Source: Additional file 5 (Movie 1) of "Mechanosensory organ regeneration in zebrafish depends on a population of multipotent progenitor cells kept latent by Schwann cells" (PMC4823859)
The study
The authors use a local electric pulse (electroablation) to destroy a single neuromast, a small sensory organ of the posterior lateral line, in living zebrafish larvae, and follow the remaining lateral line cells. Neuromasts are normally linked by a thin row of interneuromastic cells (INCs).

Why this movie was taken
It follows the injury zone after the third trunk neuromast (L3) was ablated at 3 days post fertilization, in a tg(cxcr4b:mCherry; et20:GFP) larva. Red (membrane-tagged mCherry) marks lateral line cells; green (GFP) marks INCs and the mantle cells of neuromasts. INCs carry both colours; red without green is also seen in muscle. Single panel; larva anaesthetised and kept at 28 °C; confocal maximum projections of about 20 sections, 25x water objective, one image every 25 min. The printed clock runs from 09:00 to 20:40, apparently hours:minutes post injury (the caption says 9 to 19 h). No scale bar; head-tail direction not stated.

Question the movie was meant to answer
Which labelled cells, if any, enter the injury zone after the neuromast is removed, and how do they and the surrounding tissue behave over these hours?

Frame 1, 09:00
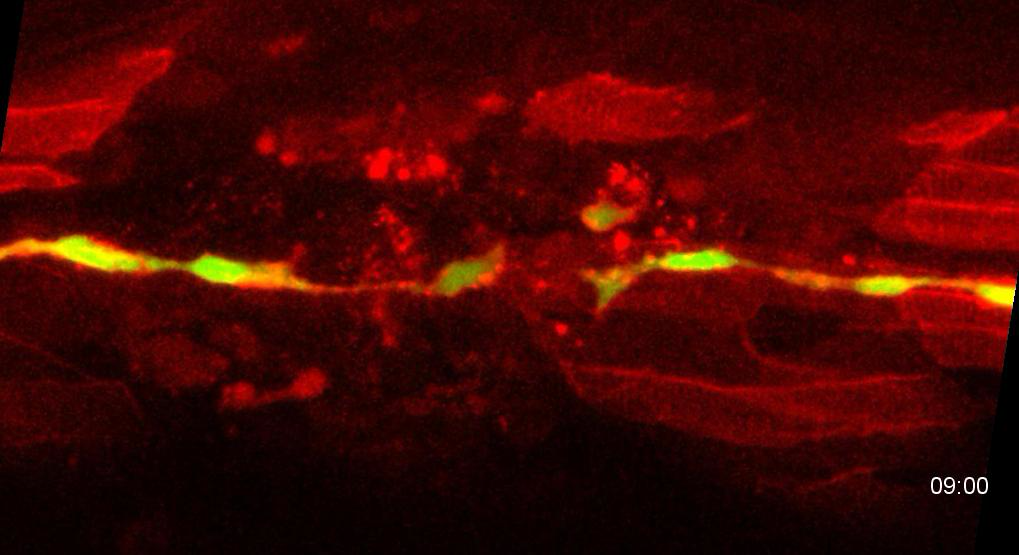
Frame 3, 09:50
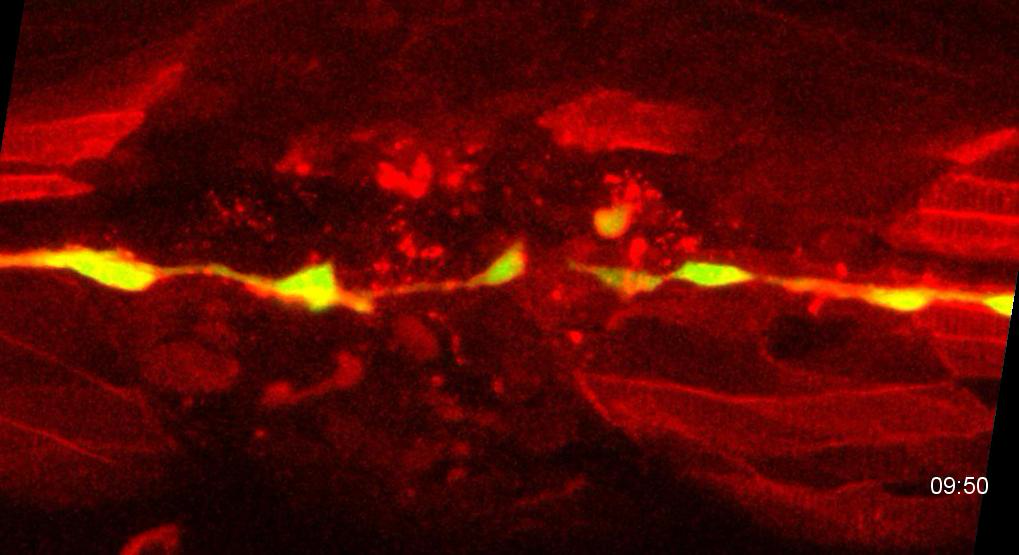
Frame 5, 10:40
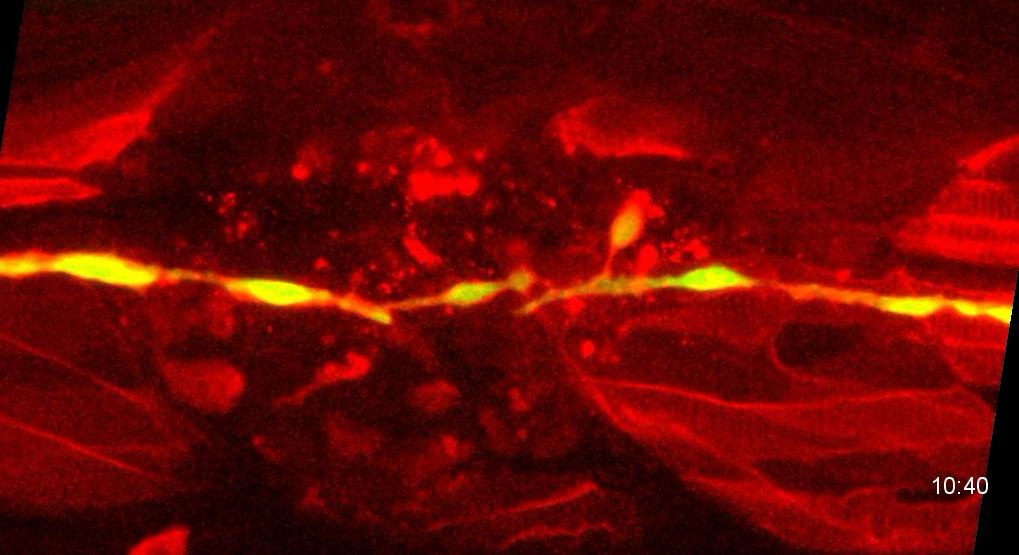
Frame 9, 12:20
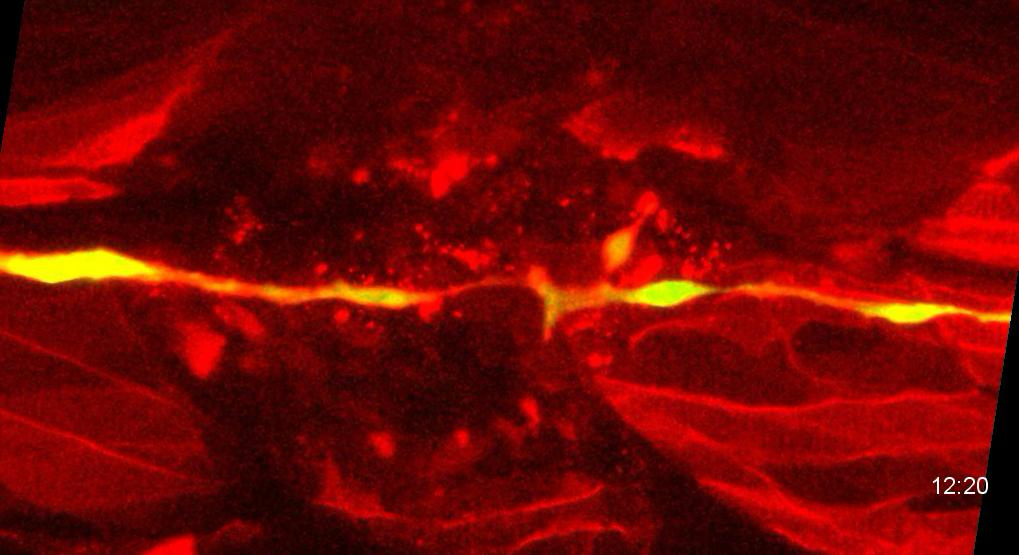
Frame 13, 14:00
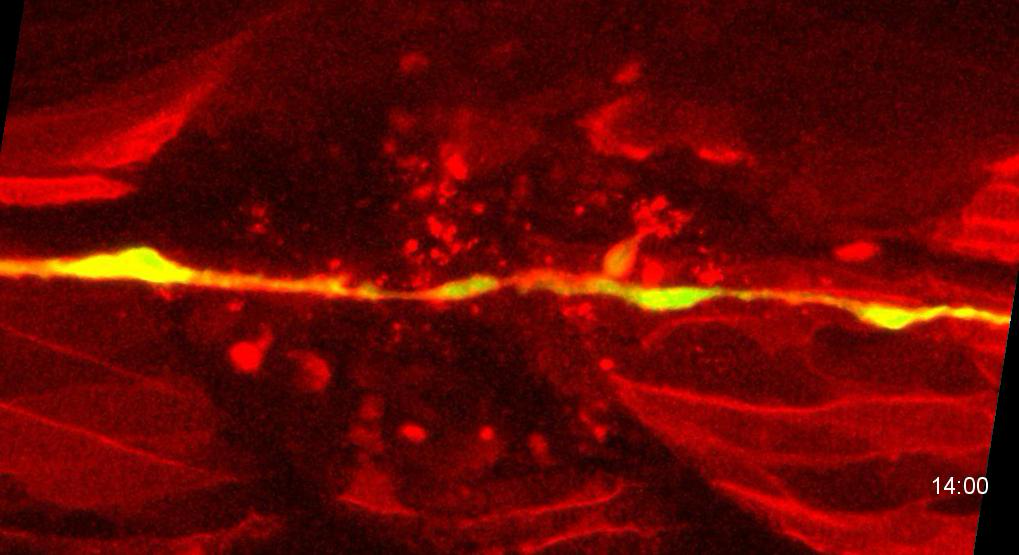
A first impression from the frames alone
Possible third GFP-bearing unit between the leader and the opposite front cell, perhaps split off from the leader. At 09:25 the leader looks bulky and almost bilobed, with an mCherry-rich patch across its middle; by 09:50 it is a single compact body. At 10:40 a GFP-bearing bulb sits at its tip beyond a narrow neck. At 11:05 this bulb is a sizeable body that stays near the opposite front while the leader retreats. It could be the leader's swollen tip, the opposite cell's front, or a separate small cell (two overlapped cells, or an unseen division). The notes treated it as a process. If it is a cell, the account of 'a thread that holds during retreat' and the count of INCs entering the wound both change.

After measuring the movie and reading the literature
Blob in the wound is probably a feeler
In the one event filmed, a small glowing blob at the front of a cell entering a fish wound is more likely the swollen end of that cell's own feeler than a new cell, because it forms at the tip and later fades, but without a marker for cell nuclei this cannot be proved.

When a neuromast is destroyed, cells of the thin strand on either side reach into the gap. The first reader asked whether a blob between the two fronts was an extra cell, perhaps split from the leader. The deciding tests (nuclei, z-stacks, single-cell labels) cannot be run on this movie, and there is one such event in one larva.

The blob itself is real. The leader is a single compact body at 09:50; a bulb then appears at its tip, and by 10:40 GFP in the neck is about half the bulb's peak. The earlier 'bilobed' look is weak: GFP under the bright mCherry patch equals the leader's average. The sizeable body at 11:05 is two things overlapping: a dim upper flap, the old bulb, where the leader's thread ends, and a brighter knot continuous with the opposite front, whose tip had been passing below the bulb.

I favour a swollen tip of the leader's own process (about 0.65). By 12:20 the flap has under half its 10:40 GFP in 98.7% of random box shifts, while an isolated cell nearby held within about 5% over the first eight frames. The flap's GFP-to-mCherry ratio falls towards the thread's.

Some measurements go against a simple story. Loss at 11:05-11:55 depends on the box. Leader plus thread gain 389 units while the flap loses 357, but the leader had changed by 445 between frames 2 and 3 with no bulb. The opposite strand gains too, and flap plus knot rises from 931 to 1516 between 10:40 and 11:05. So the bulb's contents may have gone either way, and a small cell absorbed into the overlap is not excluded (about 0.12). A split cell is not supported rather than disproved.

A better candidate for a third unit lies opposite. A dim body fronts that strand from frame 1, before any bulb, with a narrow neck to the bright cell at 09:50 and 1189-1549 units against about 3200. It may be a cell or a broad lamella; after 14:25 it cannot be followed.

Neither other movie can test this. The paper's caption says the cells extend processes from both sides until contact, and its figures viewed do not show the hours in question. Later light-sheet work reports protrusions at the leading end. What is left as new is a small detail: one swollen, fading process tip.

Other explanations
1. Bulb is the opposite front, or is taken over by it (~0.17). For: flap+knot GFP rises as the bulb fades, and they touch from f6. Against: at f5 the opposite tip lies apart below the bulb, which joins the leader by a neck.
2. Separate small cell, overlapped or newly divided (~0.12). For: f5 neck; labelled INCs increase by 24 hpi in the source; a division within 25 min, or absorption into the opposite front's overlap, is not excluded. Against: no pair of equal bodies, leader GFP not halved, bulb ~29% of the leader's and fading by f9.
3. Pinched-off fragment or migrasome-like body (~0.06). Against: thread still reaches the flap at f7-9.
Separate question: the opposite strand's dim front unit is a cell (~0.35) or a broad lamella of the bright cell (~0.65); untested.

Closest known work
PMC4823859 (opened): same movie; process extension and contact reported. Left as new: only a swollen tip, its fading and the thread, in one event.
PMC9285731 (opened, passages): nearest other paper; light-sheet imaging of lateral line regeneration shows cells with protrusions at the leading end, and divisions; no gap filling before 1 day in its injury; no swollen tip in passages read.
PMC5532600 (opened, passages): dilation in the proximal leading process of migrating neurons, said to be neuron-specific; here the swelling is distal and the body retreats.
PMC6391022 (abstract only): bleb inflation by cytoplasm flow at constant volume in zebrafish germ cells.
PMC9950420 (abstract only): retraction-fibre swellings maturing into migrasomes; here the swelling fades.

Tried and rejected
MCherry patch as a membrane partition at f2 (no GFP notch). mCherry partition in f5-8 (red near saturation). Frame repeats or drift as cause. Peak-finder count of necked tips in movie 3 (unstable). Tracking the dim front unit after f14 (identity lost). Isolated GFP cell above the strand as bulb source (stays near x~617 in f4-8). My first claim that the bulb's contents drain back into the leader: withdrawn after a check and the f2-f3 fluctuation.

